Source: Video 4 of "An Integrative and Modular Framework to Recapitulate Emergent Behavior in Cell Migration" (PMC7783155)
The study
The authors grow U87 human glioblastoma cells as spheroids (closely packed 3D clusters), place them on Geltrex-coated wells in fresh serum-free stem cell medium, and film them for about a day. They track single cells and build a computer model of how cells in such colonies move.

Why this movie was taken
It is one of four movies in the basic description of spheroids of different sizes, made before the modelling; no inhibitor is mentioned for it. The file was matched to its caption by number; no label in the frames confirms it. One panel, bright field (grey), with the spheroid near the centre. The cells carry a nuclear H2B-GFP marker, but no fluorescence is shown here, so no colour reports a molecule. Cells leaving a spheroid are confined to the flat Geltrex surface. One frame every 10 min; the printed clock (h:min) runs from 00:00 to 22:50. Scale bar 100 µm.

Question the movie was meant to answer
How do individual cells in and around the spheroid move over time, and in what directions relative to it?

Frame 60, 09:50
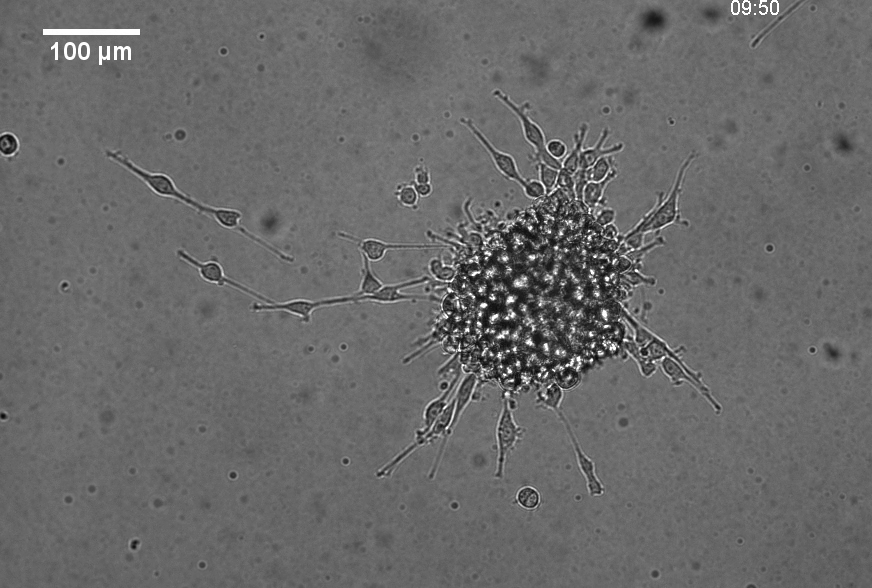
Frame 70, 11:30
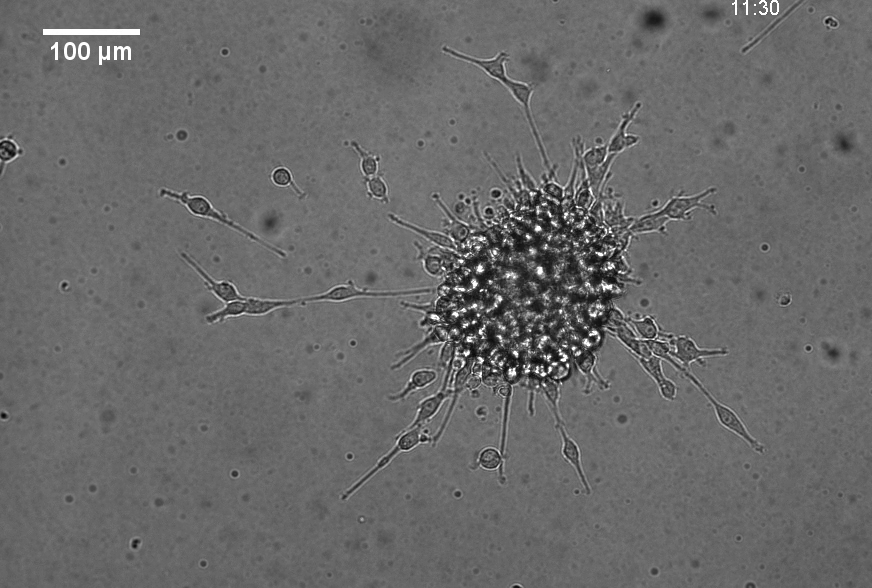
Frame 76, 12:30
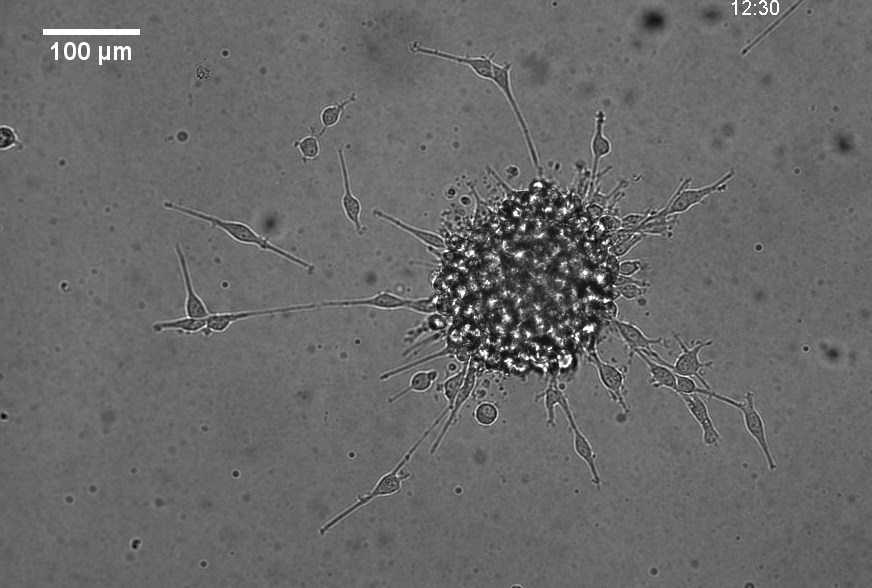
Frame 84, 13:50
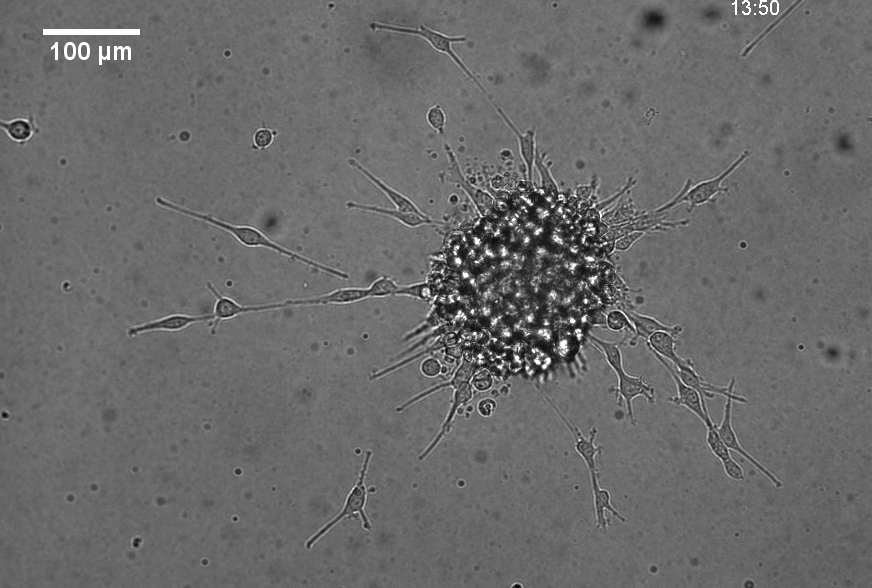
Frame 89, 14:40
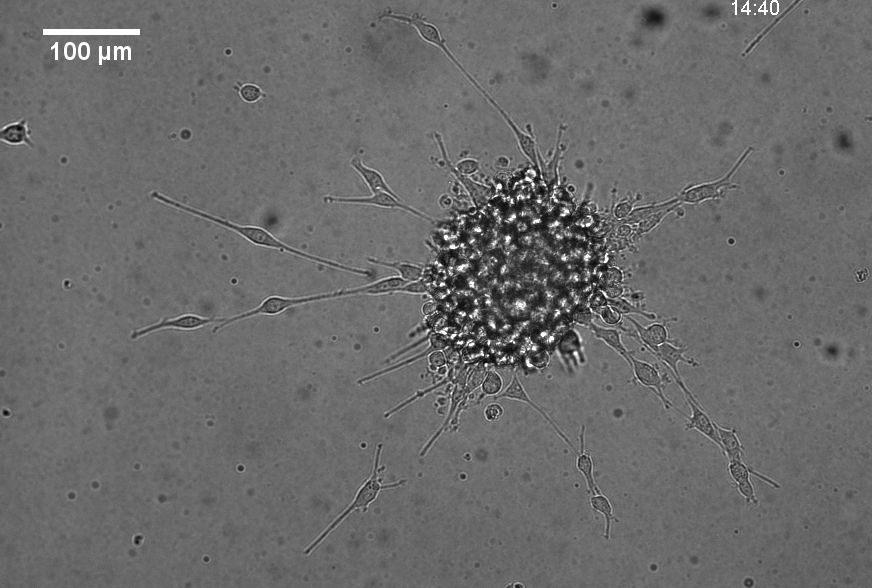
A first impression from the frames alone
Cells that escaped make sustained returns, and sectors switch between outward and inward phases. Seen: travel is mainly outward until about 06:00. Bodies then move inward, with returns of about 100 µm or more between 10:40 and 13:50. Below and at lower right most cells return between 17:40 and 20:00, after which lower-right cells move out again. The gel moves far too little to carry them. Inference: spheroid cues, tension in shared threads, contact inhibition or a time-dependent change in polarity bias could produce this. A fixed outward drive cannot. The late timing shared by neighbours is the least explained part.

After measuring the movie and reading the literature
Escaped tumour cells turn back, one by one
In this movie, 7 of 9 followed brain-tumour cells that had crawled away from a cell ball later moved back toward it by more than 40 µm without returning in step; the authors already report such returns, and their cause is untested.

The test this finding most needs, whether reversal times cluster across the population, could not be done: dense optical flow failed against hand tracks, and nine followed cells are too few.

What is seen is plain. Of nine departed cells followed by hand, seven came back toward the spheroid by more than 40 µm, five of them by about 100 µm or more. One returned 50 µm and stopped, and one did not return. The fast outermost cell on the left moved from 391 to 271 µm from the centre in two hours, and its follower from 353 to 128 µm in three.

The claim that sectors switch together is not borne out in these tracks. Below and at lower right three of four cells returned, but between 17:50 and 19:10 one moved in, one moved out and one stayed put. On the left, one cell moved in while its neighbour moved out, and the fast cell later went out again.

The gel moves more than the first reader thought. Embedded specks converge on the spheroid, by a median of 41 pixels at 220-290 pixels by 11:40, and inward in all three other movies. It still moved only about 3 µm during the fast cell's 121 µm return. Spheroids pulling in matrix is known for glioblastoma in collagen (PMC11069407).

I first thought that returns begin when the leading process lets go. Checking frame by frame, abrupt loss of the outer process accompanies inward movement in four of seven returning cells, with a marked jump of the body in two. In none of the four did the loss come before inward movement had begun. So release does not start the turn, and without counting losses in cells that do not return, a link is only a lead. One further cell turned after touching the cell ahead.

Chance is a stronger rival than the mean diffusion suggests. By the paper's mean the two best returns are 2.2 and 3.4 times the expected displacement. The fastest isolated cells in Figure S1, with the axis read as per hour to match the text, would make the first ordinary and the second 1.6 times. The authors' attractant also remains possible: the fast cell crept inward for about five hours.

The returns are in the source paper: the caption says so and Figure 1D shows the same two left cells. All five figures were opened; none plots reversal times or gel motion.

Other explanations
1. Ordinary random walk of fast cells, about 30%. With the paper's mean D (0.21 µm²/s) rms radial displacement is 55 µm in 2 h and 67 in 3 h, so A and F are 2.2 and 3.4 times that. But Figure S1A shows single isolated cells up to about 3,400 on an axis labelled µm²/s that matches the text's mean only if read as µm²/h; for such a cell the rms is about 117 µm in 2 h and 143 in 3 h. A is then ordinary and F about 1.6 times. Isolated-cell tracks in Figure 5D span 100-200 µm. The cells were also picked as striking.

2. Self-generated attractant (authors' model), about 20%. For: A creeps inward about 5 h (f81-114) with its inner process on the spheroid; 7 of 9 return; returns seen in the other large spheroid. Against: V does not return, D stops, A moves out again at f114-123. No gradient was measured.

3. Sector or shared timing cue, about 5%. S, V, Q and U disagree within the window; no valid population test.

4. Gel transport, under 5% for the cells compared (about 3 of 121 µm for A, a few µm for Q and S); it does reduce lab-frame spread over the day.

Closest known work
PMC7783155 (source, opened) is nearest: same movie, same left cells A and F, same return, attributed to chemoattraction. Left over: out-of-phase timing, process loss beside 4 of 7 returns, one collision, and inward gel motion.

PMC11069407 (opened, passages): glioblastoma spheroids contract surrounding collagen toward themselves before cells migrate. Same kind of gel convergence, so that part is a new case at most (Geltrex surface instead of embedding collagen); the passages do not report returning cells.

PMC7192581 (abstract only): spheroid contractility from collagen deformation. PMC3773336 and PMC4398973 (abstracts only): cells turning after collision; not spheroid escapees.

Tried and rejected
- "Tip release starts the return": tested frame by frame and rejected, 0 of 4.
- Dense optical flow with sector averages: failed validation; its synchrony p-values (neighbour p = 0.000, all pairs p = 0.012 and 0.006 against shifts) would favour synchrony but are not usable, since the flow misses cell motion and may carry gel or focus effects.
- Polar kymographs: late edges confounded by contrast.
- First drift script failed, replaced.
- Not run: clustering against shuffled tracks (too few cells), base rate of process loss, nuclear tracking (no GFP in file).
- Searches on recoil or stick-slip and rejoining spheroids found nothing close by title or opening.

